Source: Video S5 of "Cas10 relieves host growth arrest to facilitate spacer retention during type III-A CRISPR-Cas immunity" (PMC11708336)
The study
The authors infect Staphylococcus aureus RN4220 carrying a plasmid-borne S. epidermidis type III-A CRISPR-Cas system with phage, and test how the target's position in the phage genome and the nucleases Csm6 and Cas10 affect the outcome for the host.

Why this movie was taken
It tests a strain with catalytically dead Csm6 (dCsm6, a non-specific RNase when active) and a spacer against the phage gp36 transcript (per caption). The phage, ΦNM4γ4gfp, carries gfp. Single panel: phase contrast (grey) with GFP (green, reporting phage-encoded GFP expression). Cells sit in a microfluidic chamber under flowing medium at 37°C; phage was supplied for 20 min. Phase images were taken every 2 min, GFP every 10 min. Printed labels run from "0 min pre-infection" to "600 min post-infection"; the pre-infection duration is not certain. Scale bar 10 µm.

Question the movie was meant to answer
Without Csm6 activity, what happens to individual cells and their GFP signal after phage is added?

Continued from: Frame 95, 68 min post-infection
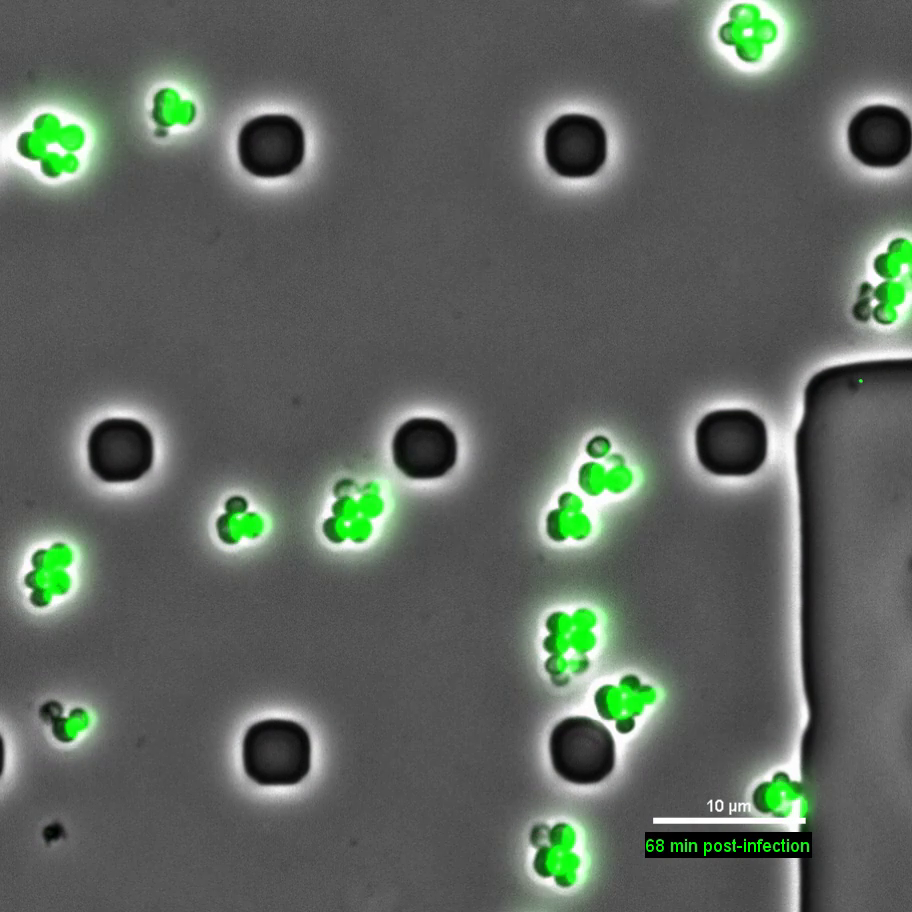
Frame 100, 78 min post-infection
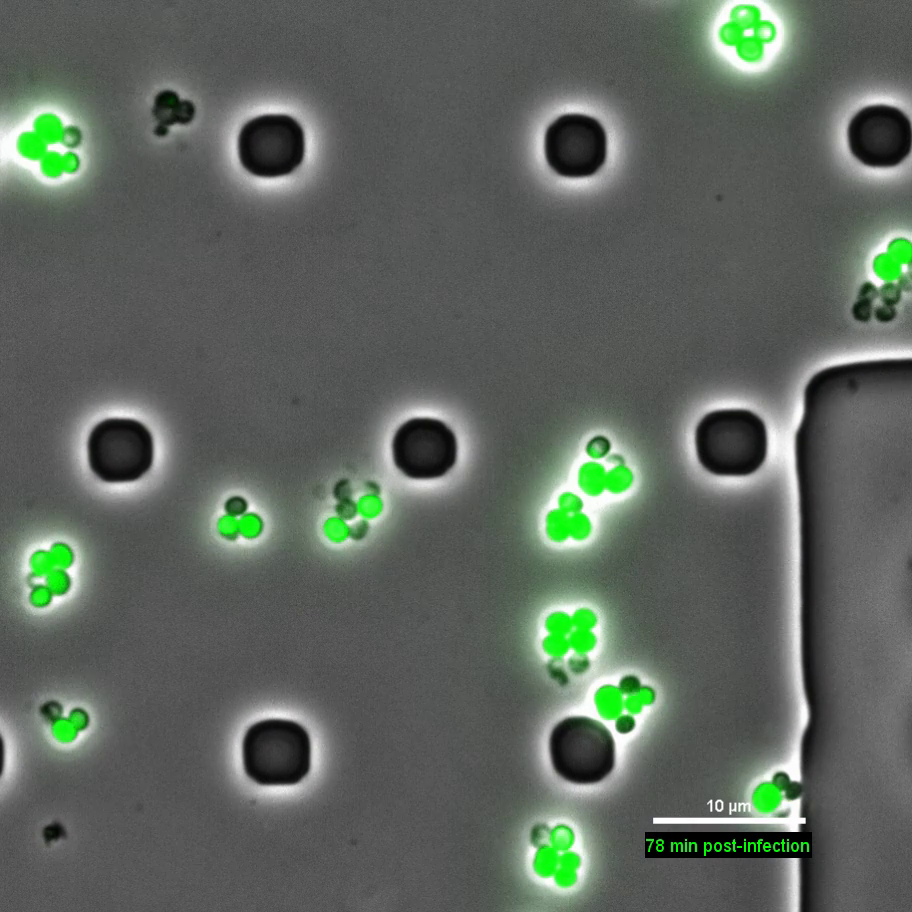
Phage-driven lysis is spreading cell by cell, so defence without Csm6 is still failing in many infected cocci. About ten more have lost GFP since 68 min. In the small upper-left trio, one bright cell bursts by 70 min and the other abruptly between 76 and 78. Their GFP-dark sister shrinks over the same interval, although it never showed more than its neighbours' glow. It may have been infected with little GFP, or damaged from outside by released endolysin. At least two touching cells in the right-hand group also darken in the final two minutes, while the group beside the central pillar loses cells progressively. Such sudden loss fits holin and endolysin breaching the envelope, with GFP carried off by flow.

Roughly 35 to 40 cells remain bright, several of them large and none clearly dividing. They may be slower-lysing, or CRISPR may be delaying the phage in them; continued GFP cannot separate these. One formerly dark cell, the upper central-right coccus, is gaining signal on the side of its septum away from its burst neighbour, so this is probably its own phage expression and not glow. That neighbour opened only around 60 min, probably too recently for its phage to be the source, so a slow start from the first exposure is likelier.

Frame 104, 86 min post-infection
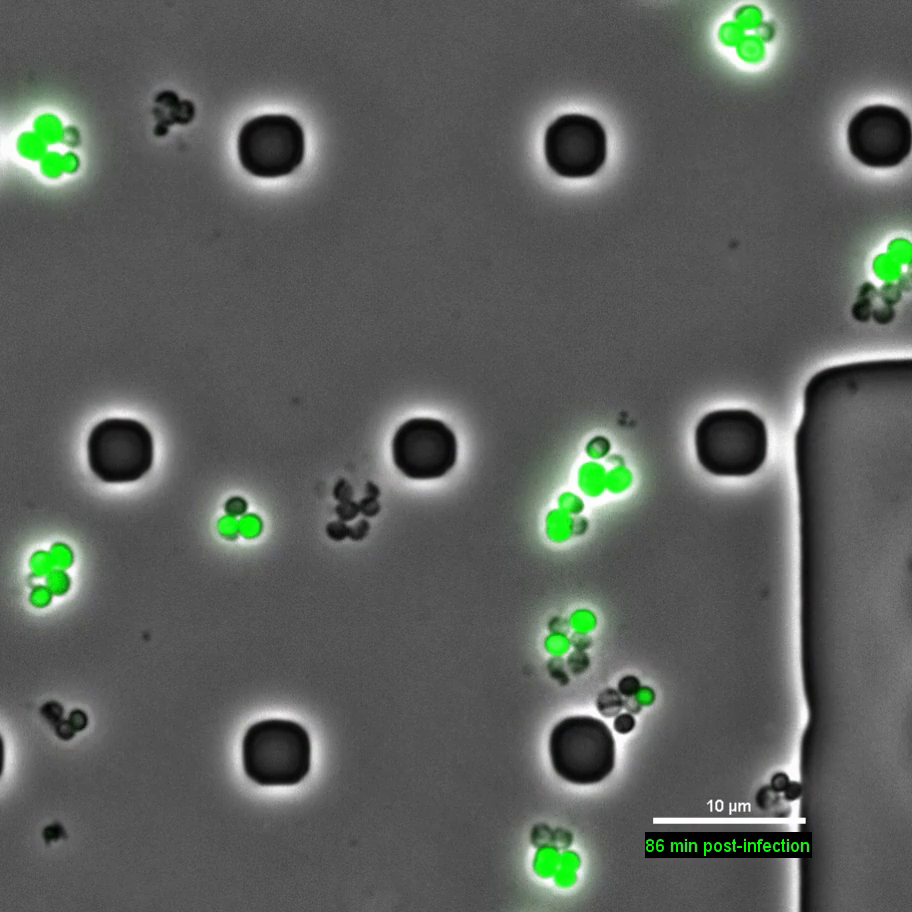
Phage lysis continues: about a dozen more infected cocci have lost their GFP and dense cytoplasm in eight minutes, so defence without Csm6 is still failing in many cells. The group beside the central pillar is now entirely lysed, its last two bright cells failing by 82 and 86 min. Above it all, timing remains individual: in one foursome, two diagonally opposite cells fade at 84 min and are gone by 86, while the other two stay bright.

The large cell above the lower pillar dims over about four minutes and leaves a pale ghost crossed by a dark band, probably its septum. It may have been dividing when infection stalled it, which would help explain the large cells noted earlier. Gradual dimming suggests GFP can leak through a small breach before the envelope fails fully.

About 25 cells remain bright. Smooth, GFP-dark cocci beside the lower pillar and side wall outlast their lysed neighbours, but whether they cleared phage or escaped infection is unclear.

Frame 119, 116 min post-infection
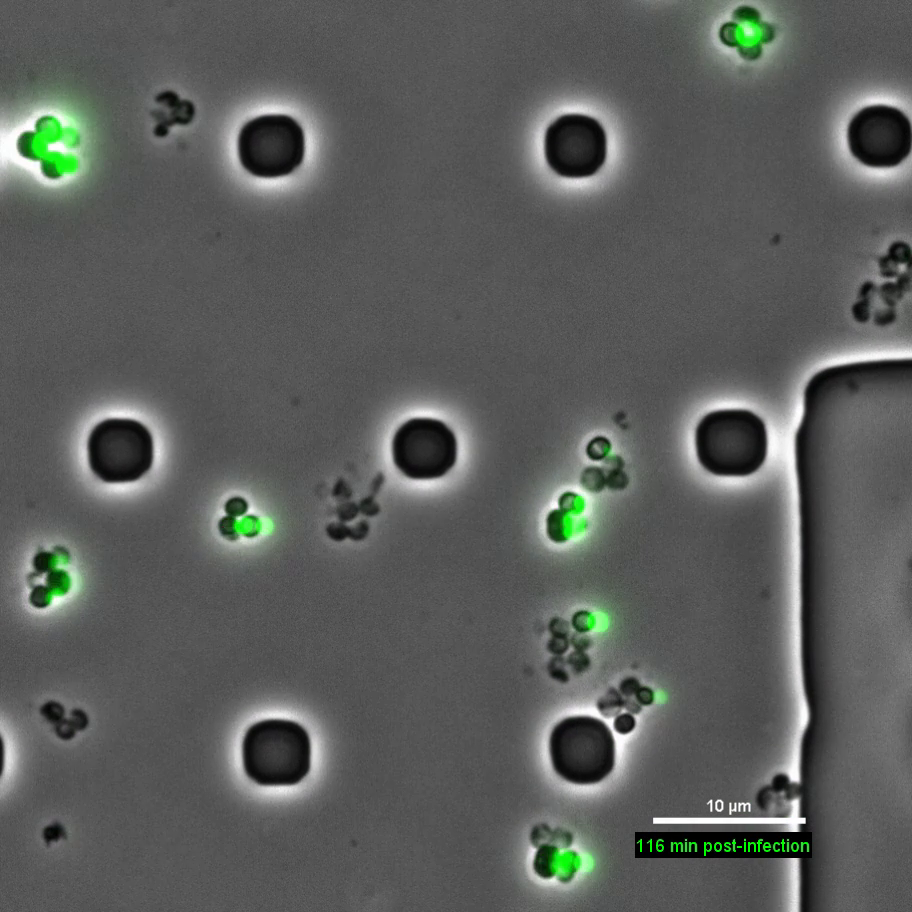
Phage lysis is slowing: about ten infected cocci lost their contents in 30 minutes, against about a dozen in the previous eight. In the upper part of the central-right group one bright cell is a ghost by 90 min and its neighbour by about 98; two cells of the top-right foursome fade by 98 and 110; and the last bright cells beside the right-hand edge burst between 98 and 106. The cells that ran the lytic cycle fastest have probably gone. About 16 remain GFP-positive, mostly intact and without clear division, so late infection, a stalled phage or partial CRISPR restraint are all possible. In the middle-left group one cell bursts while three others dim with dense bodies, which may mean phage expression has ended, though slow leakage or bleaching could look similar. Signal lying beside cells at 116 min is channel misalignment, not escaping GFP.

With its bright neighbours gone, the upper central-right coccus still glows on one side of its septum, confirming that this initially dark cell expresses phage GFP. Other dark cells fare differently: the one in the small left-hand trio and the one against the lower pillar survive, but a second beside that pillar is turning pale and those at the side wall shrink without ever glowing clearly. Lasting GFP-darkness therefore does not mean protection.

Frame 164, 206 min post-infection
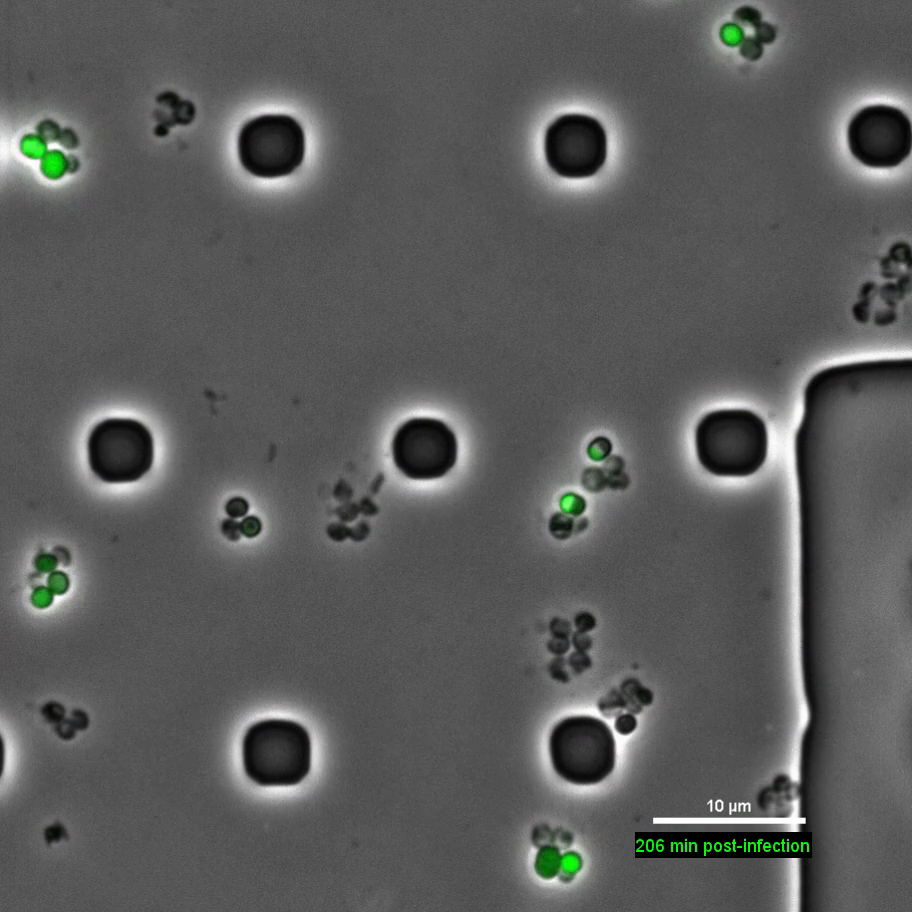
The outbreak has almost burned out, leaving a remnant of infected cocci that neither lyse nor recover. Five more bright cells burst: one each in the far upper-left group, the small left-hand trio and the group beside the lower pillar by about 122 min, the last of the group above that pillar at 138 to 142, and the large cell in the central-right group between 162 and 168, leaving a ghost. No further clear loss follows, and 11 of about 16 GFP-positive cells remain. The second GFP-dark coccus beside the lower pillar also ends as a pale ghost by about 126 min without having glowed.

The survivors show no division. With Csm6 dead, its RNase cannot be holding them, so stalled lysis, phage damage or Cas10 activity are possible. In the middle-left group all three cells lose about a third to more than half of their GFP yet stay dense, so expression is no longer replacing losses. The trio's remaining cell drops to about a quarter within some 15 minutes but keeps its outline, probably from partial leakage. The upper central-right coccus instead becomes slightly brighter, so it is probably still making phage GFP.

In the two central-right cells GFP differs sharply across a septum, suggesting that closed sister compartments had separate infection fates. No other dark cell turns on GFP, so a second infection round remains undetected.

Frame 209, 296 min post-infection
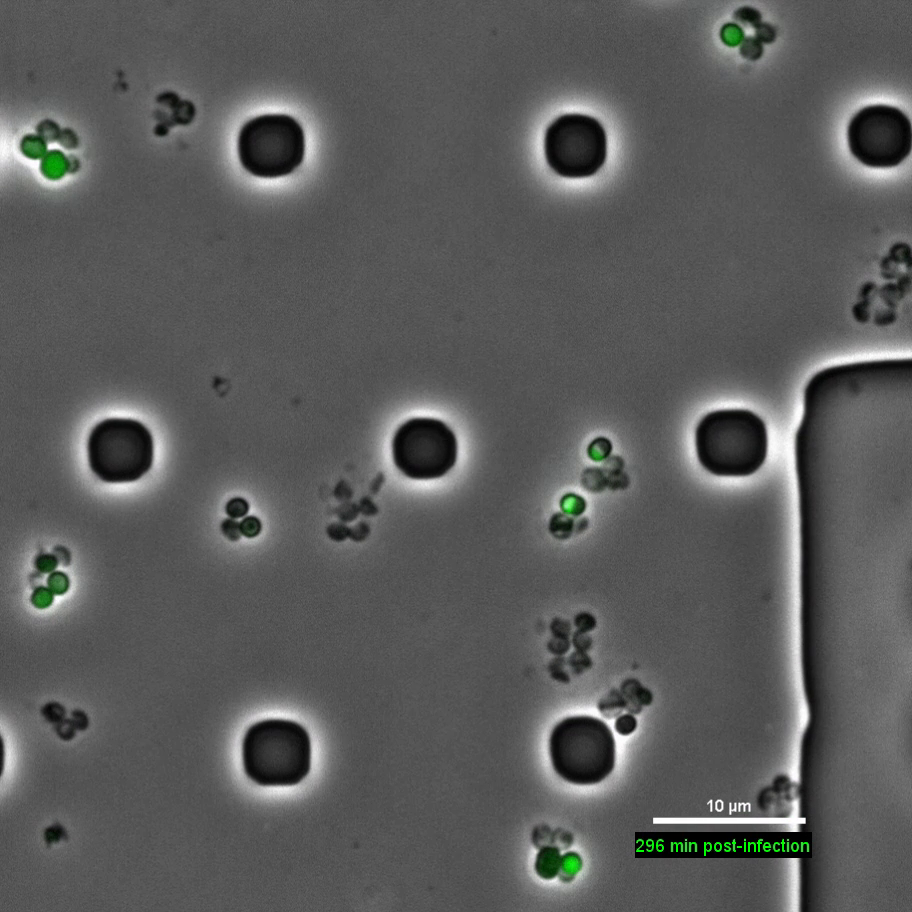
The last GFP-positive cocci have stopped bursting but are not recovering: over 90 minutes all 11 keep their outlines, and none divides. Most are losing GFP. In the far upper-left pair one sister loses over half while the other loses about a third, and the large cell in the bottom group fades by half while its neighbour stays bright, all without losing their dense bodies. Because these cells are not growing, division cannot be diluting the GFP. Phage expression has probably fallen below the rate of loss by bleaching, proteolysis or slow leakage.

The upper central-right coccus is the exception, holding its GFP almost level. All cells receive the same light, so bleaching alone cannot explain the difference, although display saturation could hide loss in the brightest cells. Expression that started late may still be topping up its GFP.

Cas10 could have destroyed the phage DNA in the fading cells, but a failed infection in dying cells would look similar. The intact GFP-dark cocci do not divide either, so persistence does not demonstrate viable, successful immunity. No new GFP-positive cell appears.

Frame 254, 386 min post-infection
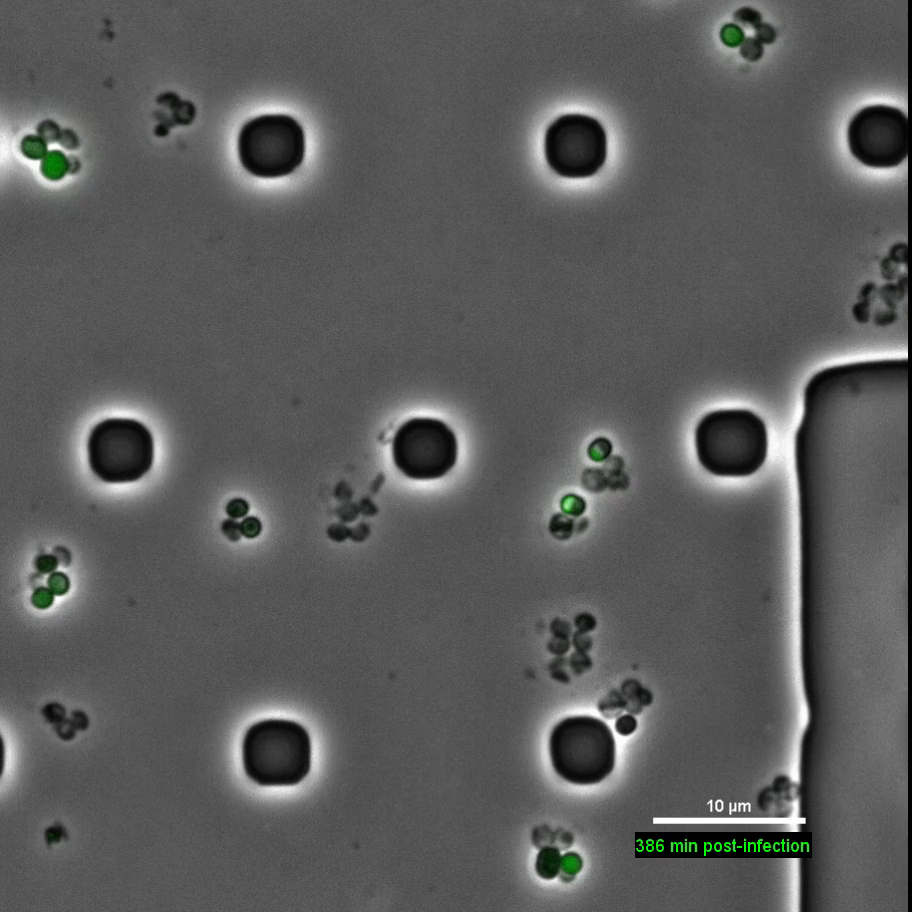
The remaining infected cocci are stuck: for another 90 minutes none bursts, divides or visibly enlarges. Even at this population's slow pre-infection growth, healthy cells should have shown some division by now, so lasting arrest or death is likelier than recovery. Csm6 RNase cannot be imposing this. Phage takeover of the host, a phage cycle that failed before lysis, or Cas10 damage could each explain it.

GFP keeps declining slowly and unevenly. The dimmer far upper-left sister fades further, the large bottom cell is now only weakly positive, and its neighbour and the middle-left cells also dim, all with dense bodies intact. Phage expression is therefore probably not replacing lost GFP. In the two central-right cells, GFP stays on one side of the septum. Free GFP would mix within seconds, so the compartments remain sealed.

The GFP-dark coccus by the lower pillar neither divides nor lyses, and faint signal in the small trio is too weak to show new infection.

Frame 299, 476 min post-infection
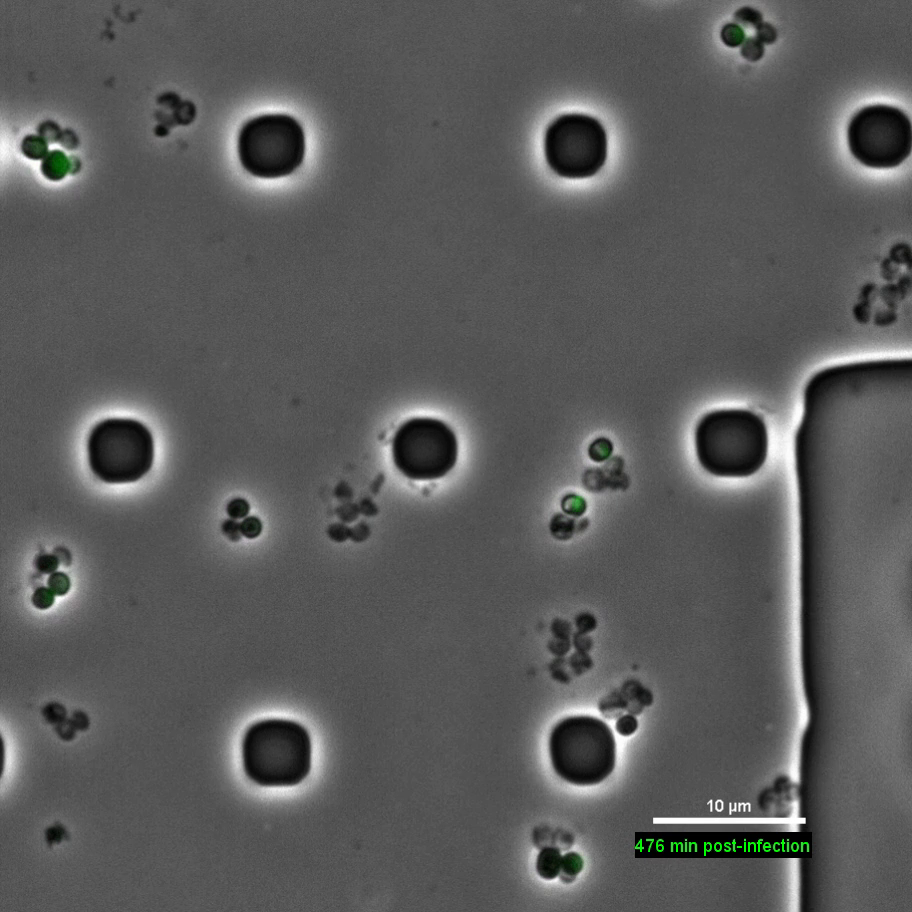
The surviving infected cocci remain arrested and are running down: for another 90 minutes none bursts or divides, while phage-encoded GFP keeps falling. The loss now reaches cells that had stayed bright, including the brighter far upper-left sister, the top-right coccus, the large bottom cell's neighbour, which loses about half, and the upper central-right coccus that had held its level for longest. The large bottom cell and the trio are close to background.

The decline is gradual and the bodies stay dense, so slow proteolysis, bleaching or leakage without replacement fits better than sudden lysis. As every clearly positive cell now dims, a shared cause such as bleaching is more plausible than I allowed. It also means the fading cannot by itself show that Cas10 has cleared the phage.

In the two central-right cells GFP still fills only part of the body. Channel shifts at 400, 432 and 476 min move its apparent side in step with every other cell, but whenever the channels line up it lies on the same side as before, so sealed sister compartments remain the best reading. The dark coccus by the lower pillar stays intact and undivided, and no new cell clearly turns on GFP.

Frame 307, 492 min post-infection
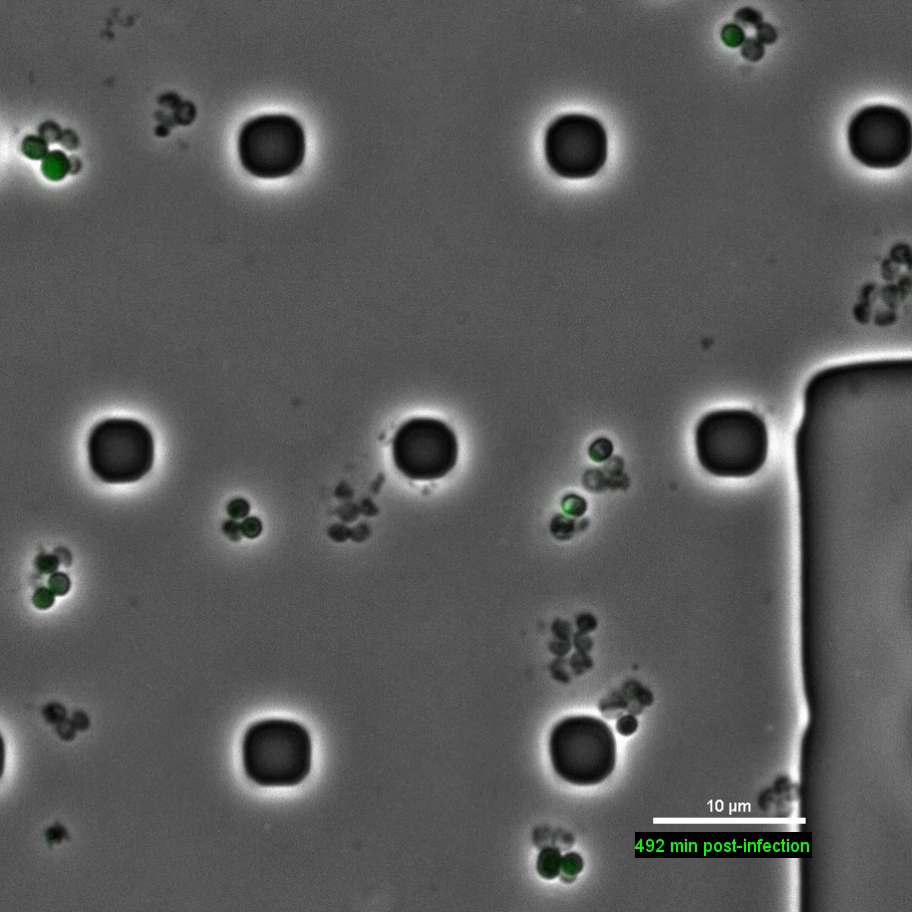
The surviving infected cocci remain arrested. Over these 16 minutes none bursts, divides or visibly enlarges, and the GFP-dark coccus beside the lower pillar is also unchanged. Such a short stretch adds little beyond showing that the stalled state is stable, and it still cannot separate lasting phage damage, a failed lytic cycle or Cas10 activity.

Phage-encoded GFP shows no clear further fall. The brighter far upper-left sister and the small trio look slightly greater in signal at times, but only by as much as the image-to-image fluctuation, so neither shows renewed phage expression or a second infection.

In the two central-right cells the GFP seems to move as the channels shift, but the other cells' signals move with it. With that shift allowed for, each cell still keeps its GFP mainly in one half, so the contents of the two sister compartments have not mixed.

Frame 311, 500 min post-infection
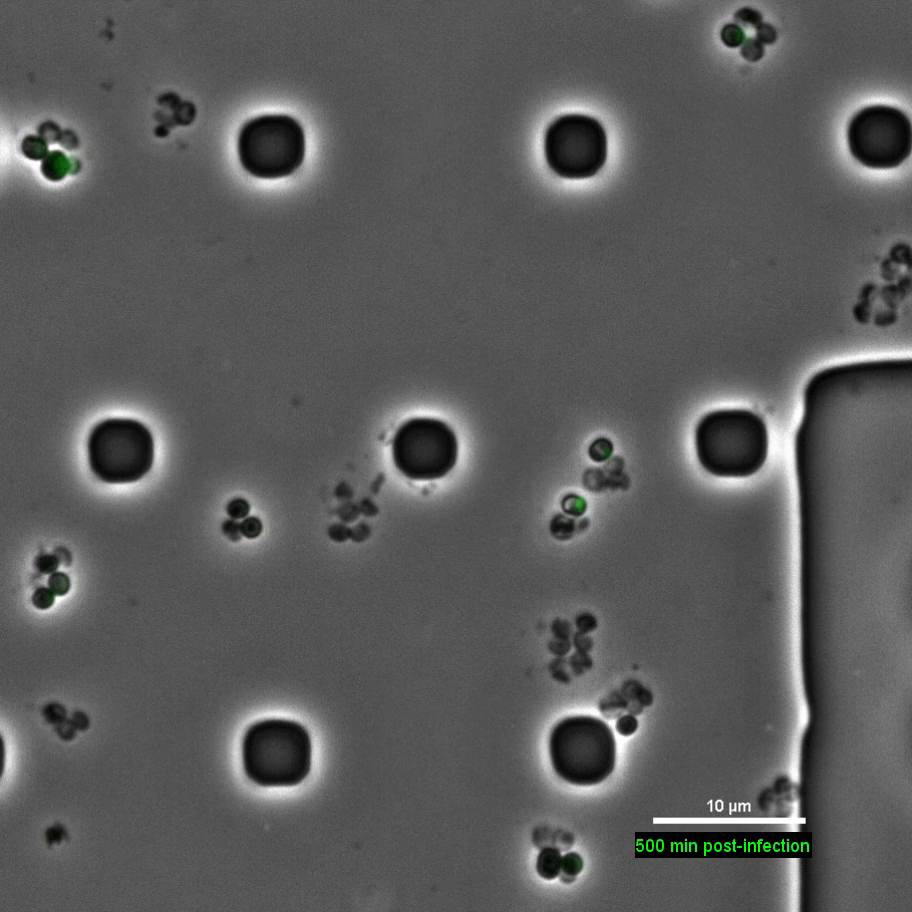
The remaining infected cocci stay arrested: over these eight minutes none bursts, divides or enlarges, and the GFP-dark coccus beside the lower pillar keeps its dense, undivided body. GFP seems to leave the left side of several cells by 500 min, including the brighter far upper-left sister and the top-right coccus. It moves the same way in separate groups and partly reverses at 498 min, so this is channel misalignment rather than leakage or lysis. Some cells, including those in the small trio, look dimmer, but too little to separate from image-to-image fluctuation.

The lower of the two central-right cells seems to have GFP opposite its pale half at 500 min, but this is the same shift; once it is allowed for, the signal returns to the pale half. No dark cell turns on GFP, so there is still no evidence of a second infection or of recovery.

